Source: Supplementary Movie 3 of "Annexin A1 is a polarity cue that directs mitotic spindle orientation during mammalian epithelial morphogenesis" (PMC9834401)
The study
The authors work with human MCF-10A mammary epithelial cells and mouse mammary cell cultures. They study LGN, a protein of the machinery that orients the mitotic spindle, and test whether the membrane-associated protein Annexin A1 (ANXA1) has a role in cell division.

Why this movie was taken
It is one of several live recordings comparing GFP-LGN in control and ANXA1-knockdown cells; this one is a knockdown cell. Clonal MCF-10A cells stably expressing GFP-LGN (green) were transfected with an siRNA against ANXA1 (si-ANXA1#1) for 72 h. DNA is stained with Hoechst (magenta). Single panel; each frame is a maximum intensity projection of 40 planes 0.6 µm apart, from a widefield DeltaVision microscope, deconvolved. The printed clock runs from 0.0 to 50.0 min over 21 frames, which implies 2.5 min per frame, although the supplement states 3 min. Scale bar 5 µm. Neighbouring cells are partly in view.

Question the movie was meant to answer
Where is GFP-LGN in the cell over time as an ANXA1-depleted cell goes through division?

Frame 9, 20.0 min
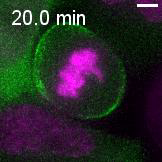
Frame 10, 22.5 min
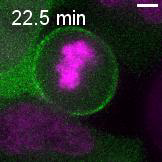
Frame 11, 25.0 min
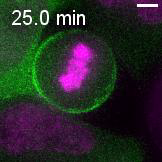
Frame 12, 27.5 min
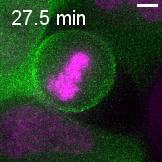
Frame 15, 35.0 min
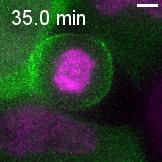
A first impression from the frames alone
Possible delayed feedback: the plate moves toward an LGN-rich end, LGN is lost there, LGN builds opposite and the plate comes back. Frames: at 25.0 min the horseshoe is closed beside the elongated neighbour; at 27.5 min the plate has slid about 2.5 µm that way along its own length; by 30.0 min LGN is depleted at that approached cortex and rising at the other corner; at 32.5 min the plate has moved back. Established: chromosome-derived Ran-GTP can clear LGN-NuMA, and LGN-bound complexes recruit dynein. Inference: attraction by LGN followed by delayed clearing would make a relaxation oscillator running across the spindle axis, where pole-facing crescents should prevent it. Only about one cycle is seen, so coincidence is a serious alternative.

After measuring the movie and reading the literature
LGN faded after chromosomes approached, one cell
In one ANXA1-depleted dividing cell, the chromosome plate slid back and forth by about 2.7 µm, and the spindle-pulling protein LGN was weakest at whichever plate end had been nearer the membrane one frame earlier; this was not seen in the other three LGN movies, and nothing shows that LGN pulled the plate or that the cell oscillates.

Three limits come first. This is one cell; the other three LGN movies do not repeat it (0 of 3); and no microtubule, dynein, Ran or Plk1 test exists here, so mechanism is untested.

LGN at the cell membrane recruits dynein, which pulls on the spindle. Chromosome signals are known to strip LGN from nearby membrane (PMC5681225), normally leaving it facing the poles. In this ANXA1-depleted cell LGN also reaches the membrane beside the plate ends.

The slide is real. Along its own axis the plate sits 1.6 µm towards the upper end at 22.5 min, 0.9 at 25.0, 1.8 µm towards the lower end at 27.5, and near the centre at 32.5, with little drift. LGN changes too: lower-end contrast falls from 39 at 25.0 min to 5 by 30.0; the upper end falls from 31 to 9.5 by 25.0 and climbs to 36 at 32.5. A display step lies between 25.0 and 27.5 min, but the two ends change oppositely in local contrast.

Timing separates the reader's two halves. LGN asymmetry is unrelated to plate position in the same frame (r = -0.04) and related one frame later (r = -0.93, six pairs, p = 0.008), robustly to settings and left-out pairs. Allowing for smooth series and lag choice, chance is 3-6%. Two of two approaches were followed by lower LGN. Against this, the lower end did not recover as the plate left, and both ends were low at 35.0 min.

The pulling half is weak: r = 0.53, p = 0.15, right direction in three of six steps; passive return to centre does as well. At 32.5 min upper LGN was highest, yet the plate stopped at the centre. With at most 1.5 excursions an oscillator is not shown.

Elsewhere, the control shows the static pole-facing pattern and no lag (r about +0.05 from a check values). In Movie 4 the upper end stayed LGN-rich as its gap shrank from 11.7 to 4.7 µm, and the lower end stayed poor as its gap opened. Those outlines are imperfect, so they are weak negatives. Movie 2 is face-on.

The paper reports the static rule in off-centred cells (Fig. 1f), the 'central' LGN class (Fig. 2) and larger plate displacements (Fig. 4). Referees raised chromosome-based exclusion and the cause-or-consequence question. What is left as new is a one-frame lag in one cell. I put lagged clearing at about 45%, coincidence at 35% and the full oscillator at 8%.

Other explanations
1. Coincidence of a drifting LGN pattern with ordinary knockdown plate displacement (about 35%). For: one cell; null P 0.03-0.06; 0 of 3 other LGN movies repeat it; the paper plots larger plate displacements after knockdown (Fig. 4l,m). Against: both ends, both approaches and all eight (dependent) sectors share the lag.
2. Attraction plus delayed clearing, the reader's relaxation oscillator (about 8%). For: the 11->12 slide goes to the LGN-rich end; low-end LGN alone versus next step r = 0.80; partial r = 0.64 after removing centring. Against: p = 0.15; 3 of 6 signs; upper end alone r = 0.10; at most 1.5 excursions; plate stops at centre while upper LGN is highest (35.5) at 32.5 min. No spindle or dynein marker.
3. z-tilt or roll of the spindle projected in 2D (about 7% as main cause). For: plate looks face-on at 35.0 min; paper reports z rotations in ~82% of knockdown cells. Against: plate length stays 53-57 px in frames 11-14 while its centroid moves.
4. Display or neighbour artefact (about 5%). For: a gain step coincides with frame 12; the bright neighbour hides the left cortex. Against: the two ends change oppositely in local contrast (low end down 39 to 5, up end up 9.5 to 22 across frames 11-13), and plate motion is in the other channel.

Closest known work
Nearest opened: PMC5681225 (HMMR, HeLa). Same: states chromosome Ran-GTP excludes LGN-NuMA from nearby cortex (citing Kiyomitsu & Cheeseman 2012, not found to open), and describes back-and-forth spindle movement with pole-proximal stripping of NuMA/dynein. Differs: pole/PLK1-driven movement, not plate ends approaching the cortex. Left as new: only a one-frame lag between plate-end approach and LGN loss, in one ANXA1-depleted cell.
PMC6240335 (opened): Plk1 limits cortical NuMA/LGN/dynein; cites Tame 2016. Same: negative regulation of cortical force generators, with pole distance sensing cited. Differs: no plate sliding in the passages read.
PMC9834401 (source, read in part): static off-centre asymmetry and knockdown displacements, not linked in time.
PMC10729819 (opened): spindle oscillation and off-centring in mammary epithelial cells; no LGN-plate lag in passages read.
PMC7521479 (abstract only): two-way crosstalk patterning the cortex to orient the spindle; a lag there is not excluded.

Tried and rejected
- Stage drift: rejected.
- Global brightness change as sole cause: a real step exists, but the two ends change oppositely.
- Clock text over the upper cortex: rejected.
- First ellipse fit poor at frame 9, replaced by path tracing; those traces bulge into the left neighbour in frames 13-15, so a fixed-circle analysis was run and agreed.
- Attraction by LGN: not significant (p = 0.15).
- Same-frame relation: r about 0.
- Replication: control lag 0 r about -0.09 and lag 1 about +0.05 (by hand from a check values); Movie 4 values run against a simple distance rule. Outlines there miss parts of the ring, so these are weak negatives. A full consecutive-frame trace of Movie 4 was not run.
- Correction to my first hand-in: a check's second cell (folder other6, picture named m2) is Movie 4, not Movie 2; checks are Movies 2 and 4.
- Kiyomitsu & Cheeseman and Tame et al. were searched for and not found as open records.

